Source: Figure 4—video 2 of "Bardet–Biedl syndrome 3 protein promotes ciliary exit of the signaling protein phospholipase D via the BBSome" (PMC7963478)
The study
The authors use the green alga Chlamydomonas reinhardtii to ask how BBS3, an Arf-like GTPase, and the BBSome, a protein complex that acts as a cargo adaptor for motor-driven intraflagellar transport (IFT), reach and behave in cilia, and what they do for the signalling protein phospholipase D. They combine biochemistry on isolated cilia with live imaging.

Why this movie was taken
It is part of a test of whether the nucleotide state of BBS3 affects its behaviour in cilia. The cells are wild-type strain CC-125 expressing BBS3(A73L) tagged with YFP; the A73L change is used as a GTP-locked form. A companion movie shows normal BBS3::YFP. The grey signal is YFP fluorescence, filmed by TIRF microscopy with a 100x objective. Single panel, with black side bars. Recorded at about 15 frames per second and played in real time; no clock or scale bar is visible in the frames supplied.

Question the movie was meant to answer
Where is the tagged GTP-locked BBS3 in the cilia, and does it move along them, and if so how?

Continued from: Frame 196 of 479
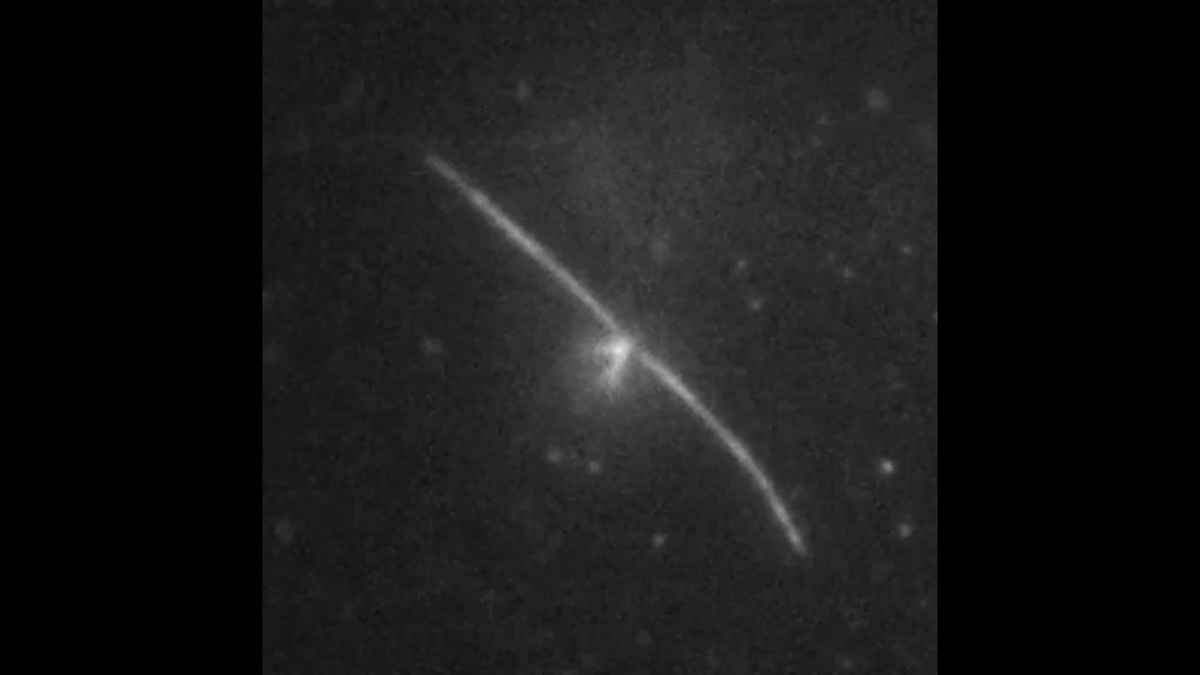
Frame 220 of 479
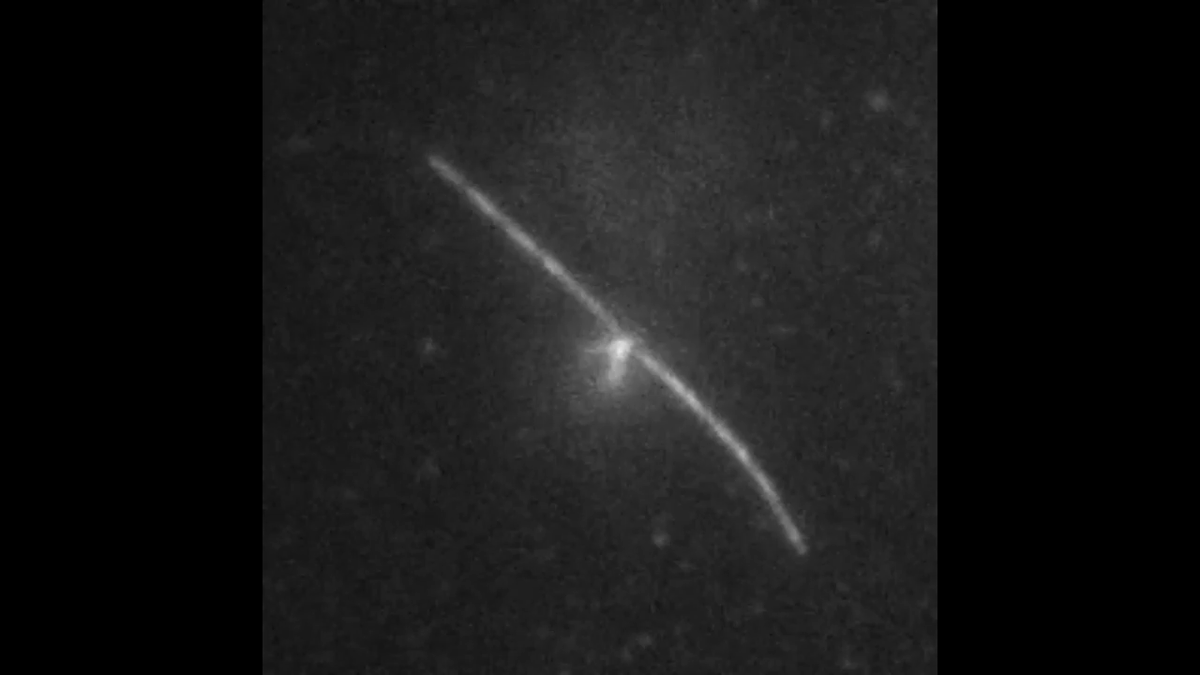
GTP-locked BBS3 stays spread along both cilia over these 0.8 seconds, but the curved cilium looks more beaded. A compact bright patch flashes a little over a quarter of the way out from its base, is gone in the next image, and another flashes at the same place 0.33 s later, when a typical IFT train would have moved 0.7 to 1 µm. A further patch appears near the bend in the last 0.07 s and is still visible at the end.

The repeat could mean a preferred spot, where BBS3(A73L)::YFP is briefly tethered or the cilium touches the glass more closely, but two flashes could also coincide by chance. Because the signal evens out between them, this is not a train paused in place. Sparse train-bound molecules cannot be excluded. On the straighter cilium, patches flicker midway without a followable path.

The basal pool keeps both arms, the side arm ending as a thin spur, and neither tip fills, so nothing indicates a burst of entry or exit.

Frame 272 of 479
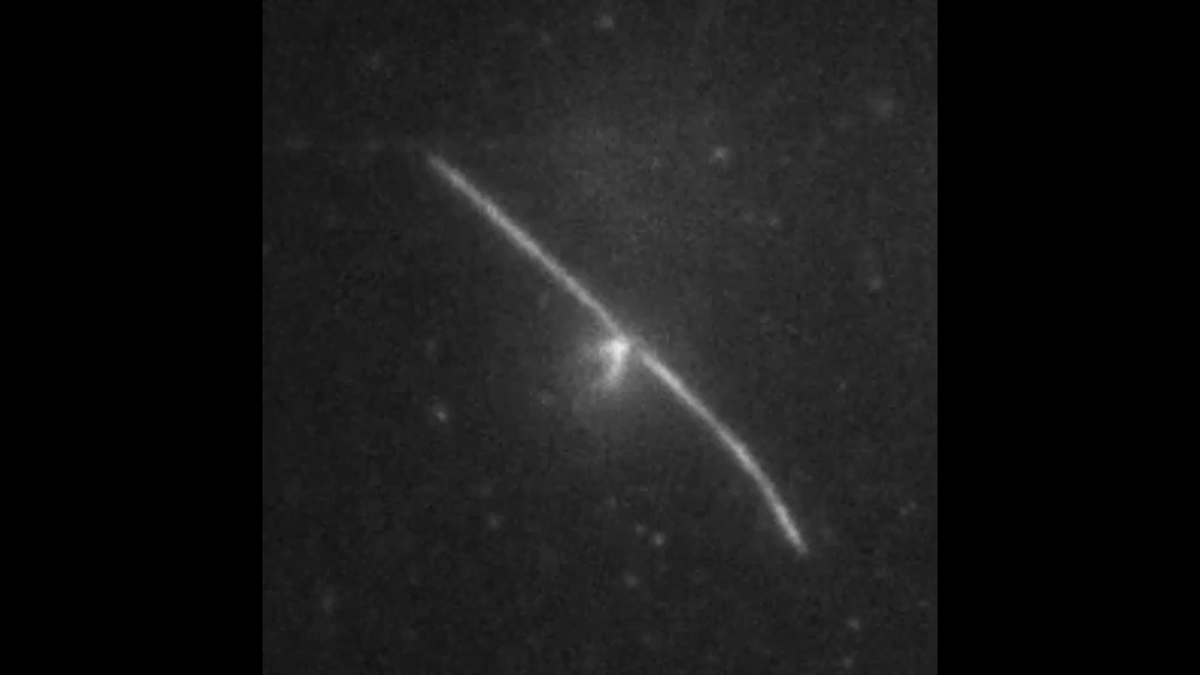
GTP-locked BBS3 stays spread along both cilia over these 1.7 seconds, with no net shift toward base or tip. Both cilia brighten slightly, by about a tenth, the straighter one mostly in its inner part and the curved one mostly in its outer part. Opposite ends of the two cilia brightening together does not look like loading from the base, and probably reflects small changes in contact with the glass.

On the curved cilium, the patch near the bend disperses and a compact patch shows again close to the bend about 1.2 s later, for a single image. Between those times other patches flash near the base, a third of the way out and near the tip, so the bend does not stand out as a special site. A train needs 3 to 5 s to run the length of a cilium at the speeds known for this alga, so a full run would have left a slanting series of positions; none is seen.

The basal pool keeps its arm into the cell body while the side spur blurs, without either cilium filling or draining.

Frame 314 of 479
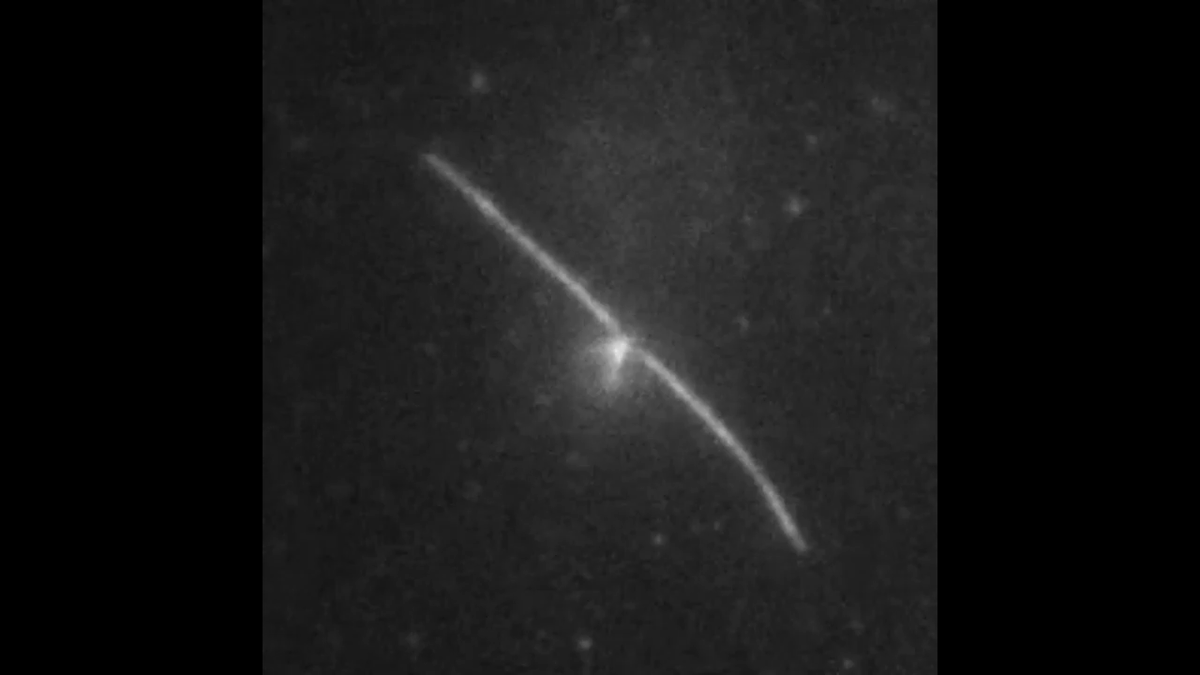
GTP-locked BBS3 stays spread along both cilia over these 1.4 seconds, with no net shift toward base or tip. On the curved cilium, a short enhancement shows a third of the way out after about 0.3 s and another near the base in the next image, too far apart for one train. A patch about four fifths of the way to the tip stays for two images at the end. These scattered, brief flashes look like chance crowding of a moving BBS3(A73L)::YFP pool rather than a fixed binding site or a train.

A train would cover about 3 to 4.5 µm over the interval, and no ordered run of that length is seen, although a faint one could be hidden in the diffuse signal. The cilium's outline stays the same, so bending does not account for the patches.

The basal pool keeps its compact core, while its arm into the cell body starts to soften, without either cilium gaining signal to match. Both cilia remain filled some 10.5 s into the recording, so any entry and exit are probably close to balanced or slow.

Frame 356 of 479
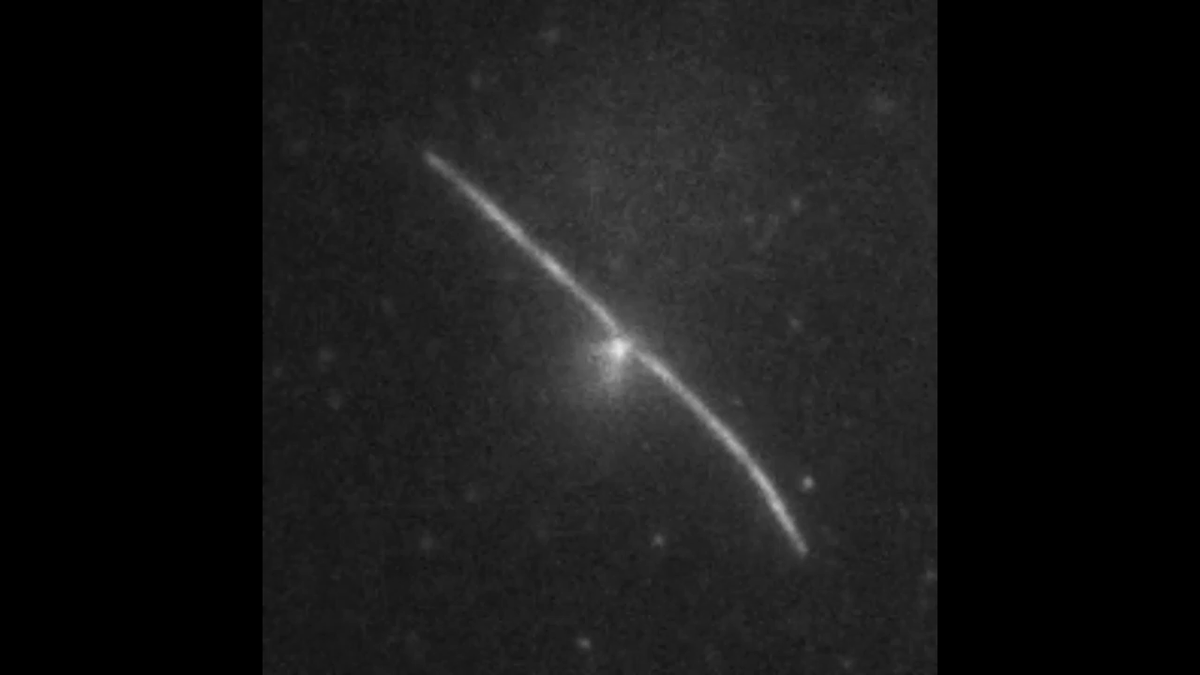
GTP-locked BBS3 stays spread along both cilia over these 1.4 seconds, but the inner third of the curved cilium flares for about half a second. Its signal rises by about a third, peaks after roughly 0.5 s and is back to its former level within about 0.3 s more. The flare covers some 3 µm nearly at once, begins slightly farther out and then reaches the base, and leaves no patch running toward the tip. That is not the order expected of a load entering by anterograde IFT, and the basal pool does not dip. Closer contact of this stretch with the glass fits best; a brief local gathering of BBS3(A73L)::YFP is possible.

The middle of the straighter cilium and the outer part of the curved one end somewhat brighter, again without a moving front. On the straighter cilium, a patch past midway shows twice within about 0.13 s, too briefly to separate tethering from chance.

The basal pool keeps its compact core while its arm into the cell body stays soft, and neither tip accumulates BBS3(A73L)::YFP.

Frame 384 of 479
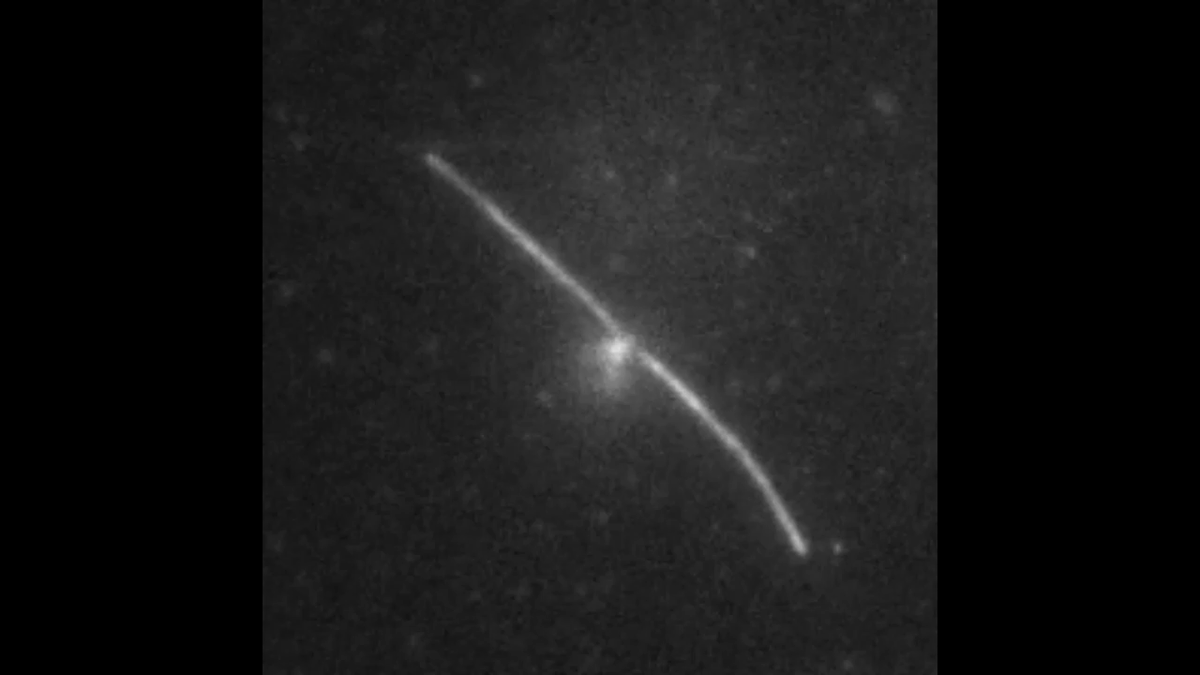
GTP-locked BBS3 stays spread along both cilia over these 0.9 seconds, with no net shift toward base or tip. On the curved cilium, two patches flash in the same image near the end, one just past midway and one a fifth of the way out, and both have gone in the next image, 0.07 s later. One train could not be in both places, and a train would not vanish, so passing crowding of BBS3(A73L)::YFP is the likelier cause.

In the last 0.2 s or so the outermost part of this cilium brightens by roughly a third, together with a smaller rise near its base. Both ends rising at once, with no patch travelling between them, argues against delivery by a train from the base. Closer contact with the glass is likely, though a short gathering of BBS3 near the tip, where trains turn round, cannot be excluded from so brief a view. The straighter cilium's tip does not follow.

The basal pool persists as a compact core with a soft arm.

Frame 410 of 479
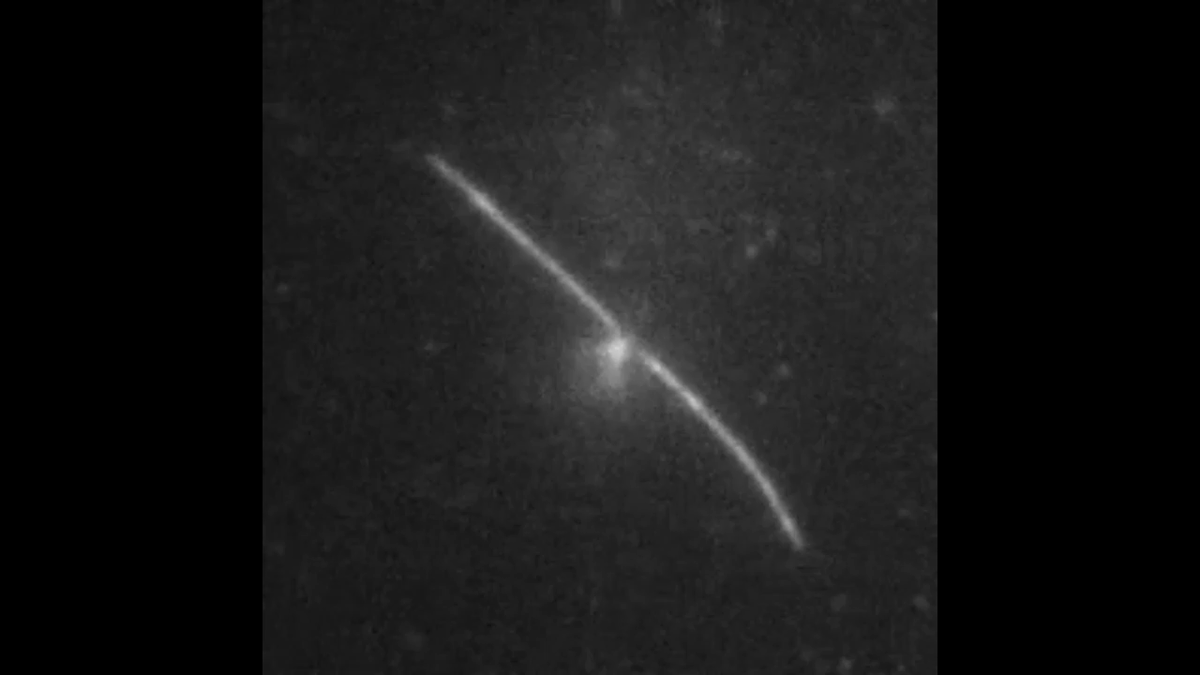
GTP-locked BBS3 stays spread along both cilia over these 0.9 seconds, with local enrichments forming and dispersing but no net shift toward base or tip. The curved cilium's tip, bright at the start, falls back well before the end, so BBS3 was not captured there lastingly.

On the straighter cilium, patches flash at several places: two appear together after about 0.2 s, one before and one past midway, and three more follow between a fifth and a third of the way out. They share a region rather than an exact position and do not advance in order, so they suggest passing crowding of BBS3(A73L)::YFP more than a tether. On the curved cilium, patches show only in the outer part, about half a second apart. They lie about half a micrometre apart, where a train would have moved about 1 µm or more, and no image between them shows a link, so this is not a track.

The basal pool keeps a soft arm into the cell body.

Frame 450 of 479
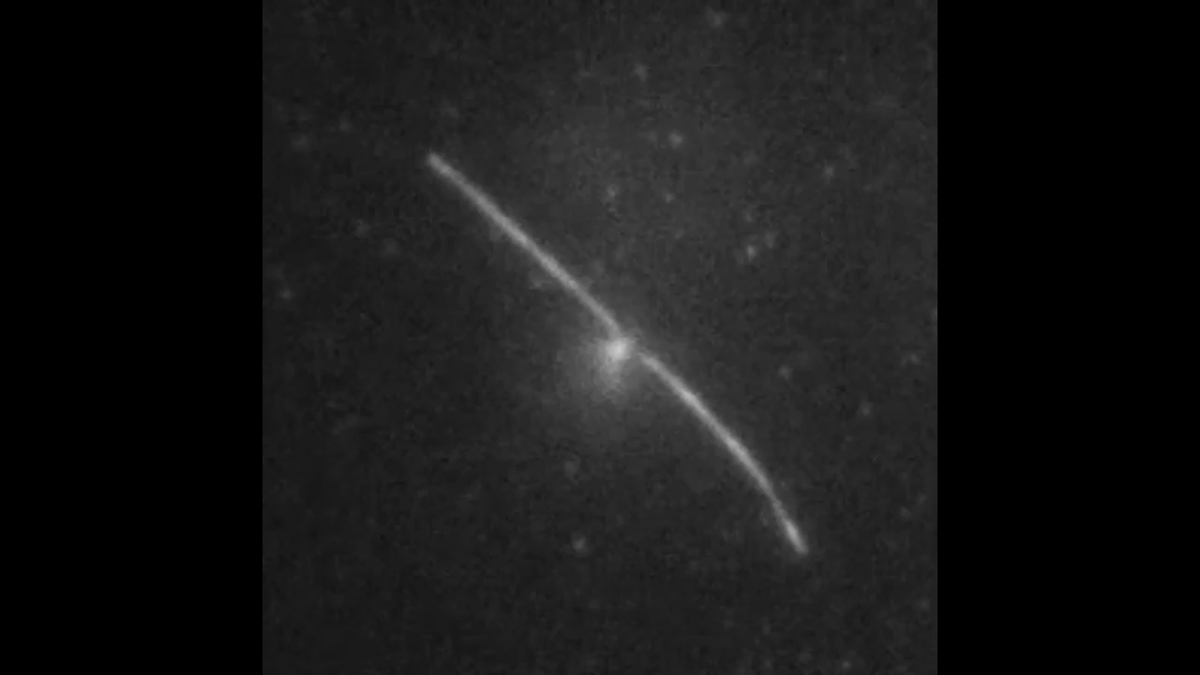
GTP-locked BBS3 stays spread along both cilia over these 1.3 seconds, with no net shift toward base or tip, and the curved cilium flickers in many places. Four patches fall about a third of the way out within a third of a second. They slip inward rather than outward, by about 1 µm in 0.2 s near the end, too fast for IFT, so they look like separate crowding events. Later a compact spot, one of the sharpest so far, appears near the bend after about 0.9 s and is much weaker in the next image.

Patches near the tip follow 0.13 s after that spot and again at the end. They lie about 4 µm beyond it on a normal-length cilium, so a single load would need some 30 µm/s, about ten times IFT speed. The two tip-ward patches are close together in position but a third of a second apart, which suggests a short-lived local enrichment rather than a train.

The outer part of the curved cilium dims slightly overall, and the basal pool's arm grows hazier, without either cilium gaining signal to match.

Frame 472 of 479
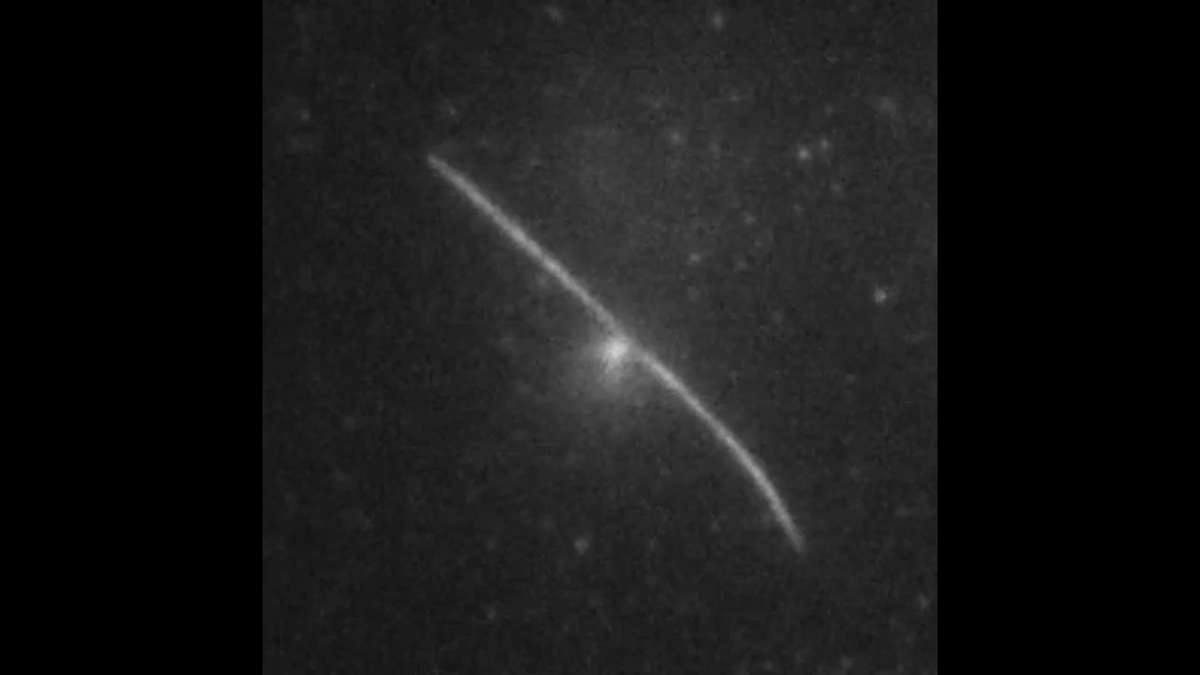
GTP-locked BBS3 stays spread along both cilia over these 0.7 seconds, still without a net shift toward base or tip, and this is one of the more even stretches. On the curved cilium, the patch near the tip fades as a spot appears before the bend, about 5 µm nearer the base on a normal-length cilium. One train would need more than 30 µm/s to link them in that 0.13 s, about ten times retrograde IFT speed. The spot is gone in the next image, and the straighter cilium shows no comparable patch. This looks like local crowding of BBS3(A73L)::YFP, though a sparse, faint load cannot be excluded.

The curved cilium's tip ends fainter, so its earlier patches were not lasting accumulation. The basal pool is compact again, and both cilia remain as full at 15.7 s as at the start, with little sign of bleaching. That favours a mainly mobile BBS3 population with balanced or slow exchange, although a steady pool alone could also come from bound molecules.

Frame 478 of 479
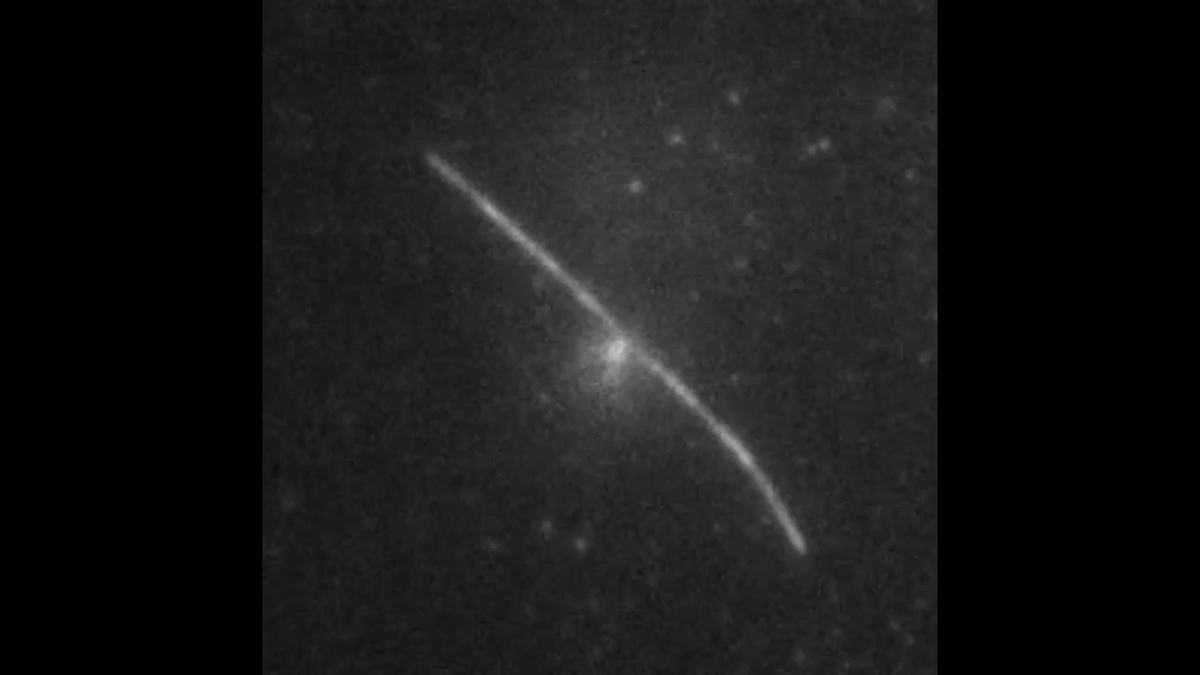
GTP-locked BBS3 remains spread along both cilia through these last 0.2 seconds, too short for much net movement. On the straighter cilium, a compact spot about two thirds of the way out holds position in two successive images, when a typical IFT train would have moved only 0.1 to 0.2 µm, too little to judge its motion. On the curved cilium no patch stands out clearly from the even signal.

The curved cilium's faint tip brightens again, so that dimming was not lasting loss. The basal pool stays compact with a faint extension into the cell body.

Over some 16 s, BBS3(A73L)::YFP therefore occupies both cilia without a train track. About nine BBSome-carrying trains would be expected in each direction per cilium in that time [PMC5703605], so BBS3 bound to them in bulk should have shown. Patches that last only one or two images and leave no memory at their sites favour mainly diffusion over a large bound fraction. Sparse train-bound molecules are not excluded; photobleaching recovery would measure how mobile the pool is.

